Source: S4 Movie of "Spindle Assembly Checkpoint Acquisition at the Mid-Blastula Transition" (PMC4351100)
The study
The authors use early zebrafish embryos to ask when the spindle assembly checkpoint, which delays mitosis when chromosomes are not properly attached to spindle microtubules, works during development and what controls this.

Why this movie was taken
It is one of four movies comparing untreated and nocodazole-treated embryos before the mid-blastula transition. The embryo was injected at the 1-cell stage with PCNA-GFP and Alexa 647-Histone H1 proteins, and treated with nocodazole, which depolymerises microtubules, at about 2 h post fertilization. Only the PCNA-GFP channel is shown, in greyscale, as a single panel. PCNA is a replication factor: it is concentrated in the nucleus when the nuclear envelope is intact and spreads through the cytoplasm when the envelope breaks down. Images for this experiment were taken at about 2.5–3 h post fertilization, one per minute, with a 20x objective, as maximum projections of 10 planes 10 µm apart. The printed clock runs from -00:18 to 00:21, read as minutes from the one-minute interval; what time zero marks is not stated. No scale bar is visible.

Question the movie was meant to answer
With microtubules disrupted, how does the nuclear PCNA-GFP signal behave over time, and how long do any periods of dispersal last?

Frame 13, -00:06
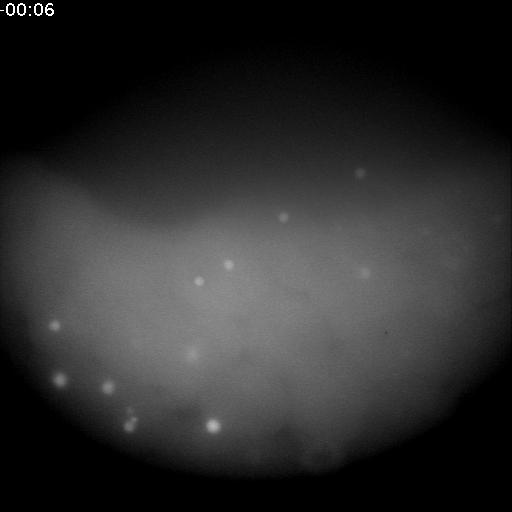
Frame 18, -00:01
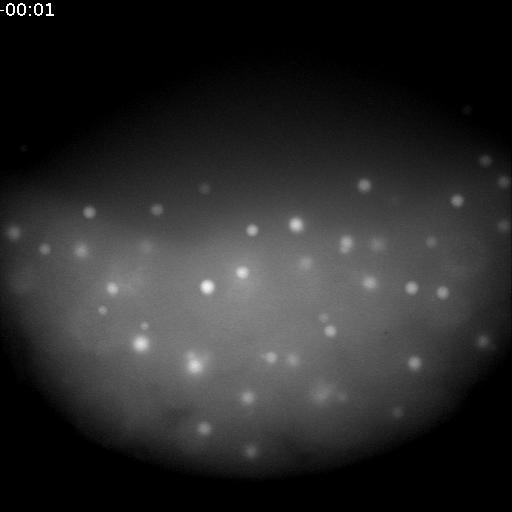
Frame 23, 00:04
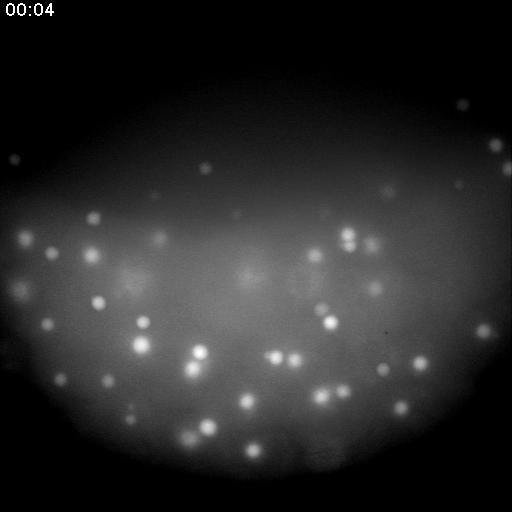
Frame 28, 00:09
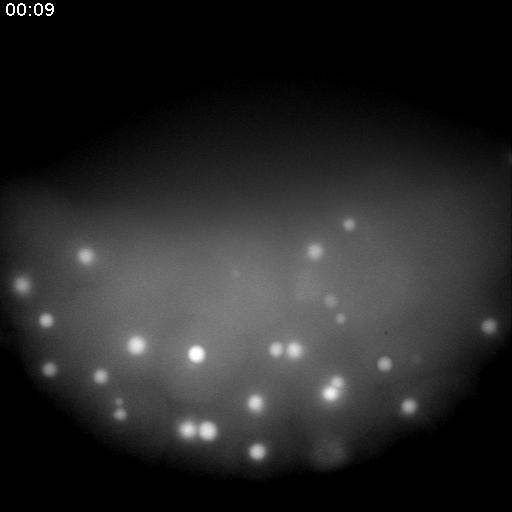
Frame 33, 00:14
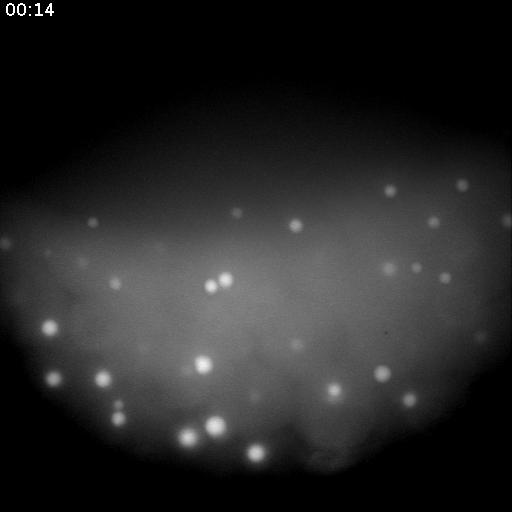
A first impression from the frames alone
Interphase lengthens steeply toward the margin while dispersal stays about constant. Seen: central nuclei appear at frames 12-13 and lose PCNA-GFP at frames 19-21, whereas last-flank margin nuclei return near frame 21 and most hold signal until frames 38-40. Both groups stay dispersed for roughly 5-10 minutes. So interphase differs more than twofold within one embryo, and the mitotic wave spreads out in its second pass. Inference: the mitotic timer is uniform but S phase or Cdk1 activation is regionally slowed, for example by Chk1, DNA-to-cytoplasm ratio or cyclin supply. Nuclear count stays flat, so if DNA keeps doubling, slowing could track DNA content without division. Periods near 22 minutes in the untreated embryo mean this need not be a drug effect.

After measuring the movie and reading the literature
Nuclei at one edge cycle much more slowly
In one zebrafish embryo with microtubules blocked, nuclei near one edge stayed in interphase about two to three times longer than most others, while the period with PCNA dispersed was not longer and was even slightly shorter.

When microtubules are removed, zebrafish nuclei at this stage keep dissolving and rebuilding their envelopes without separating. The reader proposed that interphase lengthens steeply toward the margin and dispersal stays constant. The first half holds in this embryo with exceptions; the second does not.

S3 is the histone channel of the same embryo, so nuclei can be followed while PCNA is dispersed. Nuclear number stays flat. Second interphase was at least 13 min in 10 of 10 nuclei near the lower edge, 6 of 10 in the next band and 2 of 15 elsewhere (medians 17 and 7 min). This survives an absolute threshold and removal of crowded nuclei and is recovered from PCNA alone and from loss-to-loss periods. The two exceptions show it is not a smooth gradient, and whether the lower edge is the anatomical margin is unknown.

Dispersal is not longer where interphase is long. It is shorter: rho about -0.77 in both rounds. Slow nuclei release PCNA gradually, and timing from the start of loss reduces the gap to 11.3 versus 9.6 and 10.6 versus 8.0 min without removing it (the last group is 4 nuclei).

Interphase grew from one cycle to the next in 8 of 8 nuclei whose first onset is visible. Fast nuclei also began to lengthen: 2 of 2 complete pairs and 6 of 10 cut off by the movie end. Histone brightness predicts length at a given position (partial 0.61). I infer one lengthening programme, perhaps tied to DNA gained without division, running ahead at one edge. That is untested: brightness is a weak proxy for DNA, spacing of nuclei has no effect, and nothing here reports Chk1, Cdk1 or cyclins. An early regional difference or uneven drug remains possible.

The one untreated embryo has no spatial pattern under a measurement that finds it in S4. But it is at a different orientation and has more nuclei, so it cannot decide whether the drug matters. No second treated embryo is available.

The paper reports mean mitosis and an unchanged total cycle, data not shown; none of its four figures plots interphase by position. Interphase growing each cycle under nocodazole with mitosis unchanged is published for ascidians (PMC7290841), and regional timing in normal fish is known. This is a clear but single-embryo new case of a known kind. Interphase by position and DNA content in several stage-matched treated and untreated embryos would settle it.

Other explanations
1. Regional difference already present without drug (marginal or future yolk-syncytial nuclei slow first): about 30%. For: strong position effect beyond brightness; animal-to-vegetal waves in untreated fish (review). Against: no position effect in 1 untreated embryo, though that embryo has another orientation and many more nuclei, so does not exclude it. Anatomical margin not identified.
2. Uneven drug, light or temperature: about 15%. For: one-sided pattern in one embryo; slow nuclei also lose PCNA more slowly. Against: dispersal not prolonged; untreated embryo shows no gradient. Uneven drug not excluded.
3. Detection artefact (depth, haze, overlap, tracking swaps): about 5%. For: crowded nuclei exist, e.g. x203 y424 (23 min) lies beside another nucleus and x125 y408 is a cluster. Against: result survives removing crowded nuclei and changing threshold, and controlling local histone background (partial 0.76); fast nuclei fall to baseline and return while edge nuclei stay bright.

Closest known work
Nearest: PMC7290841 (opened in passages). Nocodazole-treated ascidian embryos: interphase increases each cycle, mitosis unchanged, DNA builds up without cytokinesis. Same: core behaviour. Left as new: zebrafish, a regional difference inside one embryo, and slightly shorter dispersal in slow nuclei.
PMC10978805 (opened in passages): review; cells lengthen cycles differently with nucleus-to-cytoplasm ratio; fish mitotic waves. Same: regional lengthening. Different: dividing embryos.
PMC13680386 (opened in passages): zebrafish phase coherence lost about cycle 10. Different: fixed, untreated, no per-nucleus interphase.
PMC6593175 (opened in passages): spatial genome activation in frog; no cycle-length result in passages read.
PMC9259616 (abstract only): cricket syncytium, cycle length varies with nuclear density. Different: spacing has no effect here.
Older classic zebrafish cell-cycle papers were not accessible and were not read.

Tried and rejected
Relay of overlapping nuclei: rejected by histone tracks and by removing crowded nuclei. Saturation: rejected. Local spacing: no correlation. PCNA uptake rate: unrelated to length (0.13). Constant dispersal: rejected; slow PCNA loss (2-5 versus 1-2 min) explains only part. My earlier within-nucleus list of 14 was cut to 8, because the other first interphases began before the movie or were not clearly off at onset; x203 y424 (12 to 23) dropped as crowded. PCNA fall time in the untreated embryo discarded: median 9 min, but nuclei divide and signal fades slowly, so not comparable; it means slow loss cannot be called abnormal. Reader's 22-min untreated period: about right, but uniform in space.

